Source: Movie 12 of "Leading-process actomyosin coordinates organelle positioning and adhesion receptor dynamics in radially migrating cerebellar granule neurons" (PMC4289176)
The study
The authors culture cerebellar granule neurons from postnatal day 7 mice, which migrate along glial fibres in the dish, and film fluorescently labelled organelles, the actomyosin cytoskeleton and cell adhesions in them, with and without cytoskeletal drugs.

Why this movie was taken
It is a check on the primary cilium probe in a neuron without drug treatment. Green is Arl13b-Venus, the label for the primary cilium. Red is the PACT domain of pericentrin fused to Kusabira orange (KO2 in the movie caption, KO1 in the figure legend), the label for the mother centriole. A dim green signal also fills the outline of the cell; the caption does not explain it. The glial fibre and the nucleus are not labelled. Single panel, spinning disk confocal; 13 frames, one every 3 min, for 36 min. The printed clock is hours:minutes:seconds. Scale bar 10 µm.

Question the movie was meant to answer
Where are the green and red labelled structures relative to each other and to the cell, and how do their positions change, if at all, over time?

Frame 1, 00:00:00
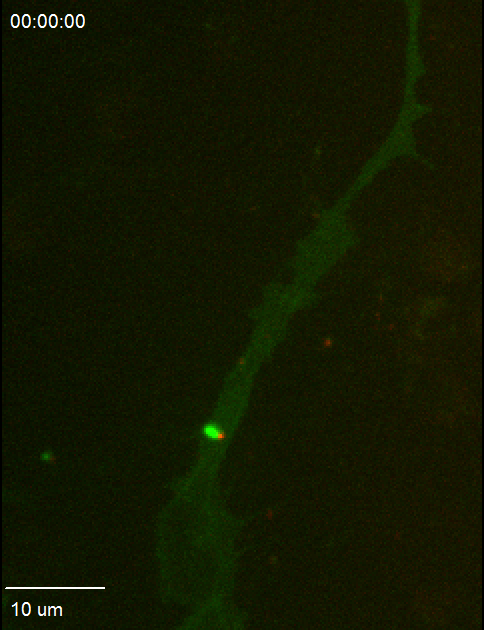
A cerebellar granule neuron migrates along glia by extending a leading process and then moving its nucleus and soma forward. In earlier work the centrosome often enters the proximal leading process before the soma advances, with microtubules and actomyosin thought to coordinate the two. The mother centriole can also serve as the basal body of a primary cilium, a sensory organelle that receives signals such as Sonic hedgehog. Arl13b, a small GTPase attached to the ciliary membrane, marks the cilium, and the PACT domain marks its centriolar base. The movie tests whether the two stay paired, and so whether the cilium reports centriole position in an untreated cell.

At the start, this neuron carries a single compact cilium, roughly 2 µm long, with the PACT spot abutting one end, as expected for a cilium on its basal body. The pair sits in the proximal leading process, several micrometres ahead of the wider region that is probably the soma; its dimmer interior may be the unlabelled nucleus. The cilium lies across the process, its base inward and its far end near the cell margin. Faint Arl13b-Venus elsewhere probably reflects overexpressed protein in plasma membrane or cytoplasm, and it reveals a long process with small lateral protrusions. One frame cannot show whether the cell is migrating.

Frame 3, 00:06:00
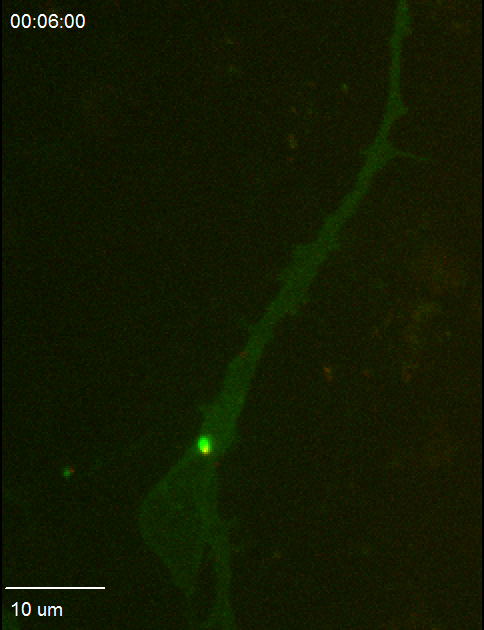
The soma closes up behind the cilium while the cilium stays joined to its centriole. At the start a narrow neck separated them; by 6 min the soma's broad front tapers to almost directly behind the cilium, and its outline has become a smooth spindle. This fits forward movement of the soma, perhaps with the nucleus, but reshaping could contribute. The cilium and centriole do not lead this step: relative to the surrounding cells, the cilium's body ends within about 0.5 µm of its starting place, because most of its apparent 1.5 µm shift toward the soma is a movement of the whole field. Behind, a gap opens between the soma's narrowing rear and a thick process running along its flank.

The pair also pivots. The PACT spot swings round to the soma-facing end by 3 min, then overlaps the Arl13b-Venus signal as the cilium looks shorter, more likely tilt toward the optical axis than resorption. A basal body turning with its cilium supports a physical link, probably reoriented by forces on centrosomal microtubules. Farther ahead, the process slims and its lateral protrusions remodel.

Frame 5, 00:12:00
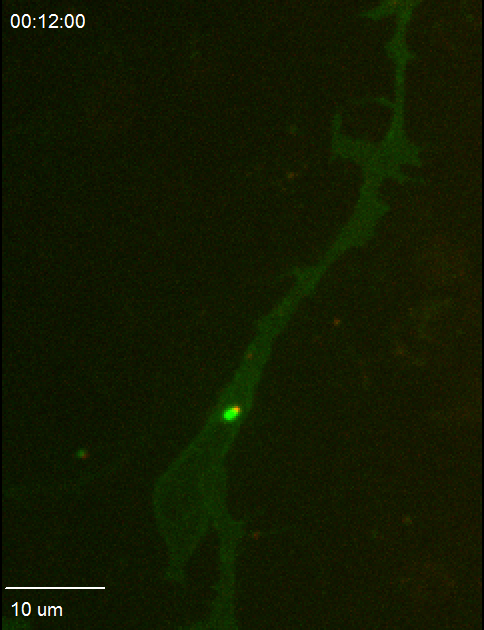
The centriole now leads the cilium up the leading process, after making no clear progress in the first 6 min. The centriole advances about 4 µm, faster before 9 min than after because the pair also flips end for end, while the cilium's body moves about 3 µm. The soma follows by only about 1–1.5 µm as its rear taper draws in. The pair therefore gains about 2 µm on the soma, which fits the centrosome-first stroke described in other granule neurons (PMC5331215).

The PACT spot changes from the soma-facing to the leading end of the cilium by 9 min, a turn of roughly 150°, and stays there at 12 min, with the cilium trailing. This is what a pull on the centriole through its microtubules, probably by dynein or actomyosin flow, would produce, but the forces are not visible here. The cilium's apparent length hardly changes from 6 to 12 min, so nothing suggests regrowth or resorption during the turn.

Farther ahead, the process spreads into a broad, branched lamella between 9 and 12 min, probably by actin assembly, perhaps probing for adhesion.

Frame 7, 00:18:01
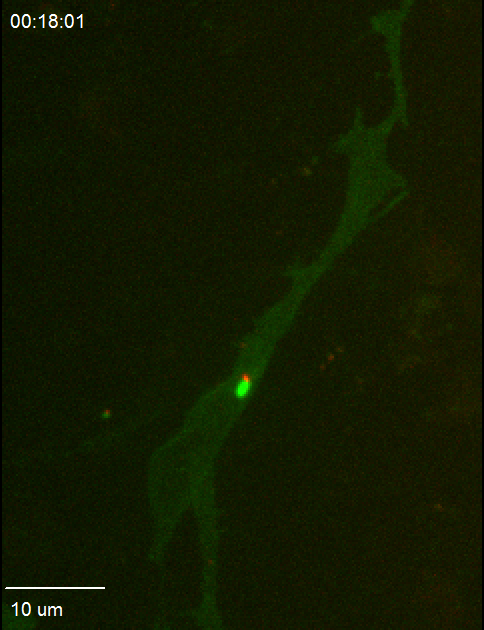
The neuron is now moving its soma and its cilium–centriole pair forward at similar speeds. The pair advances about 3 µm at a steady pace, while the soma's shoulder and the fork behind it follow by roughly 2.5 to 3 µm, so the lead gained earlier is held. A lateral protrusion farther up the leading process stays almost still as the pair approaches it, which argues against whole-cell drift as the main cause. By 18 min the soma also broadens just behind the cilium, perhaps as cytoplasm or the unlabelled nucleus pushes into the process base.

The PACT spot stays on the leading end throughout, and the cilium swings from oblique to nearly parallel with the process, trailing its base. Their clearer separation probably reflects the pair turning into the imaging plane rather than detachment. This alignment fits continued pull on the centriole, with the cilium towed passively, though forces remain unseen.

Ahead, the lamella fills in by 15 min and then narrows, leaving a thin side spike, consistent with actin remodelling.

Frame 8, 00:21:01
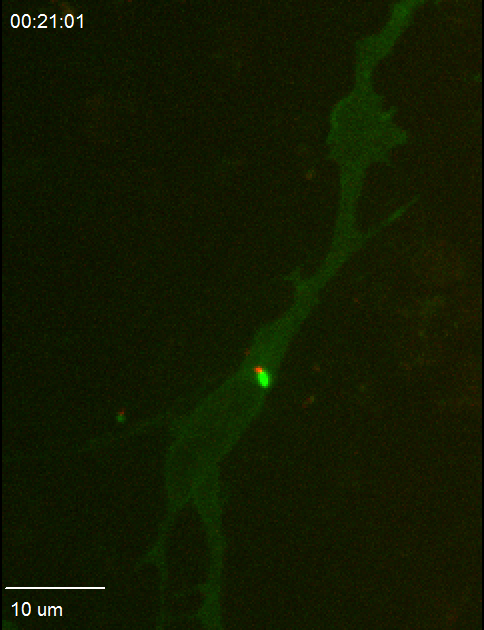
The soma keeps advancing and begins to close on the cilium–centriole pair, which no longer pulls ahead. The pair moves about 1.5 to 2 µm up the process, while the soma's rear advances about 3 µm and its body widens right up to the cilium. The unlabelled nucleus may be moving into this region. The fork behind advances less than 1 µm. There the soma's rear margin can be seen crossing the outlined end of the thick process, whose signal adds to the soma's, so this process probably lies over or under the soma and need not be its own trailing attachment.

The PACT spot still leads, but the pair has pivoted by roughly 45°, putting the cilium's free end near one side of the cell, oblique to the process. This weakens the simple towing idea: sideways forces, perhaps from the arriving soma or uneven microtubule pull, probably act too.

Ahead, the earlier lamella has thinned to a shaft while a spiky one spreads farther out, consistent with actin-driven protrusion shifting distally; the side spike persists.

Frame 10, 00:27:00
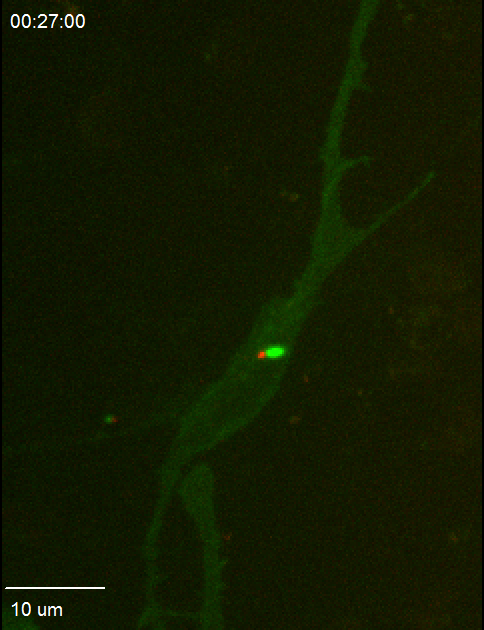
The soma slides clear of the end of the thick process it had been crossing, and continues to gain slightly on the centriole. Its rear margin draws forward in both steps, roughly 3 µm or more in all, until by 27 min a gap separates it from the rounded end of that process, which has stayed almost in place. The soma's own rear remains joined to the slender trailing branch as a long taper. Because the thick process keeps its position and shape as the soma leaves, it probably belongs to a neighbour; release of one of this cell's own attachments is less likely but not excluded.

The cilium and centriole stay joined, and the centriole advances about 2.5 to 3 µm, a little less than the soma, which broadens ahead of the pair. The pair pivots by roughly 70°: it lies across the cell by 24 min, then the cilium's free end points slightly forward. The PACT spot has lost its lead, further weakening simple towing.

The distal lamella collapses and a new one forms nearer the soma before narrowing, so the distal shift of protrusion does not last.

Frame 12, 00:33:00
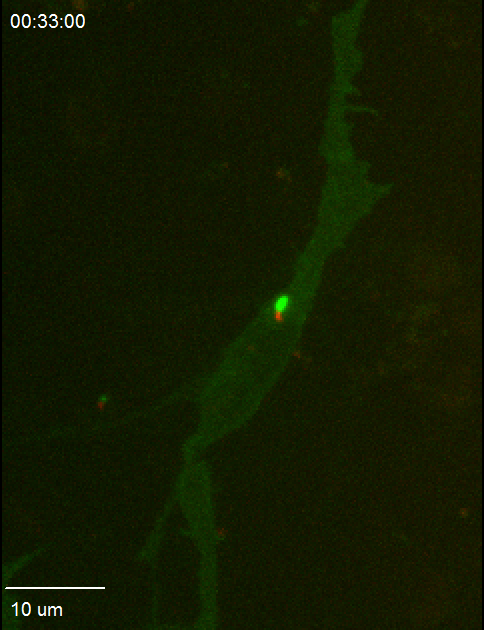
The cilium–centriole pair now regains a lead over the soma, travelling to the point where the soma narrows into the leading process. The centriole advances about 4 µm, only about 1 µm of it before 30 min and about 3 µm after, while the soma's rear moves perhaps 2–3 µm and its front shoulder hardly shifts. The soma thus still gains until 30 min, and the pair then pulls ahead. This renewed advance fits alternating rather than constant coupling between centriole and soma.

The cilium pivots by roughly 60°, mostly after 30 min, so its free end leads and the PACT spot faces the soma, opposite to the 9–18 min arrangement. The pair stays joined, but its direction of travel does not fix which end leads. Microtubule pull or cytoplasmic flow could move it in either orientation.

Behind, the slender trailing branch thins, while the thick process's rounded end stays put and the soma's taper comes to lie across or against it. Its lack of retraction after the soma left is further evidence that it is probably a neighbour's. Ahead, the long side spike shortens as the process broadens, probably through actin remodelling.

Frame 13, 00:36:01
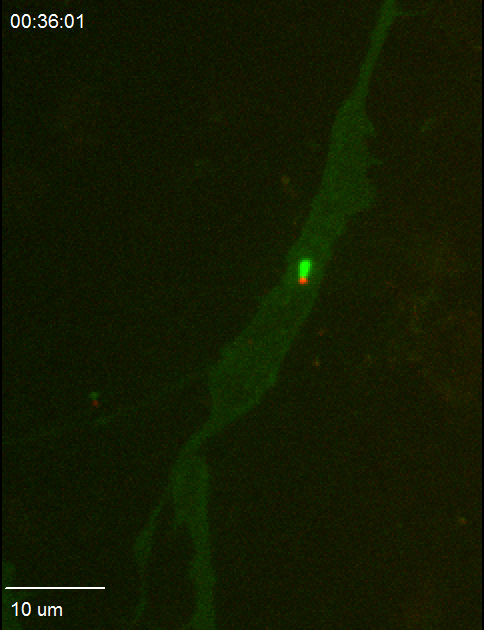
The cilium–centriole pair makes its fastest step, and the soma follows more slowly. The centriole advances about 3.5 µm up the leading process in 3 min relative to the surrounding cells, while the soma moves roughly 1–2 µm, so the pair's lead grows. The cilium stays in front with the PACT spot at its soma-facing end and barely pivots, so the whole unit travels with its base trailing. Pull on the centriole through microtubules, or forward cytoplasmic flow, could do this; the process also widens around the pair, perhaps as cytoplasm enters.

Behind, the soma draws out a thin trailing neck continuous with the slender rear branch. The thick process's rounded end hardly moves, as expected of a neighbour's process rather than a retracting attachment.

Ahead, the lamella loses its pointed corner and the distal shaft thins and swings sideways, consistent with actin remodelling.

Across the frames, the pair stays joined and progresses up the process, but its lead over the soma and its orientation vary.

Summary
A migrating granule neuron moves its soma along its leading process, while the centrosome, which in other work usually enters the proximal process before the nucleus moves (PMC5331215), helps coordinate that movement. Here the mother centriole bears a single Arl13b-labelled cilium, and the two advance as one unit. They begin in the proximal process at 0 min and turn with little net movement until 6 min as the soma closes up behind. From 6 to 18 min they advance faster than or level with the soma. From 18 to about 30 min the soma gains on them. From 30 to 36 min the pair pulls ahead again with its fastest steps, about 3–3.5 µm each. The centriole's net displacement is about 18 µm, or 0.5 µm per minute, after removing a field drift of up to about 1.5 µm. The soma also slides off the end of a thick process that it overlaps, probably a neighbour's, which stays in place. Ahead, lamellae form and collapse, probably through actin remodelling. Coupling between centriole and soma is therefore loose and variable; the forces behind it are unseen.

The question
The movie clearly shows that the cilium and mother centriole stay adjacent. The PACT spot abuts or overlaps one end of the Arl13b signal in every frame, with their centres 0.5–1.3 µm apart, so the cilium reports centriole position to within about 1.5 µm. Both remain in the proximal process or front part of the soma and travel forward with the cell (compare 0, 12, 21, 27 and 36 min). Their orientation is not fixed: the centriole leads at 12 and 21 min, lies beside the cilium at 27 min and trails it at 36 min. The answer is only partial for the nucleus and glial fibre, which are unlabelled, and it rests on one cell.

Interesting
1. From 12 to 36 min the cilium–centriole pair turns in one rotational sense at every step, by roughly 220° in all. This could reflect persistent torque from microtubules or cytoplasmic flow. Before 12 min the pair also turned the other way, and 3-min sampling leaves the continuity uncertain. Fast three-dimensional imaging with labelled microtubules, with and without dynein inhibition, would test it.

2. The pair's fast late steps coincide with a wider proximal process and a lamella closer to the soma, whereas the slow 21–24 min step accompanied collapse of the distal lamella. Adhesion or actomyosin pull nearby could help advance the centriole. This is a low-confidence correlation, because the step to 30 min was also slow although a lamella lay nearby; imaging F-actin and adhesions, then locally inhibiting myosin II, would test it.

3. A faint paired Arl13b and PACT signal wanders several micrometres outside the visible cell, its two parts changing their relative direction. It could be a dimly expressing neighbour's cilium, a shed fragment, or one moving autofluorescent particle caught by the two channels at slightly different times. Confidence is very low; a membrane label, untransfected controls and staining for acetylated tubulin would distinguish them.

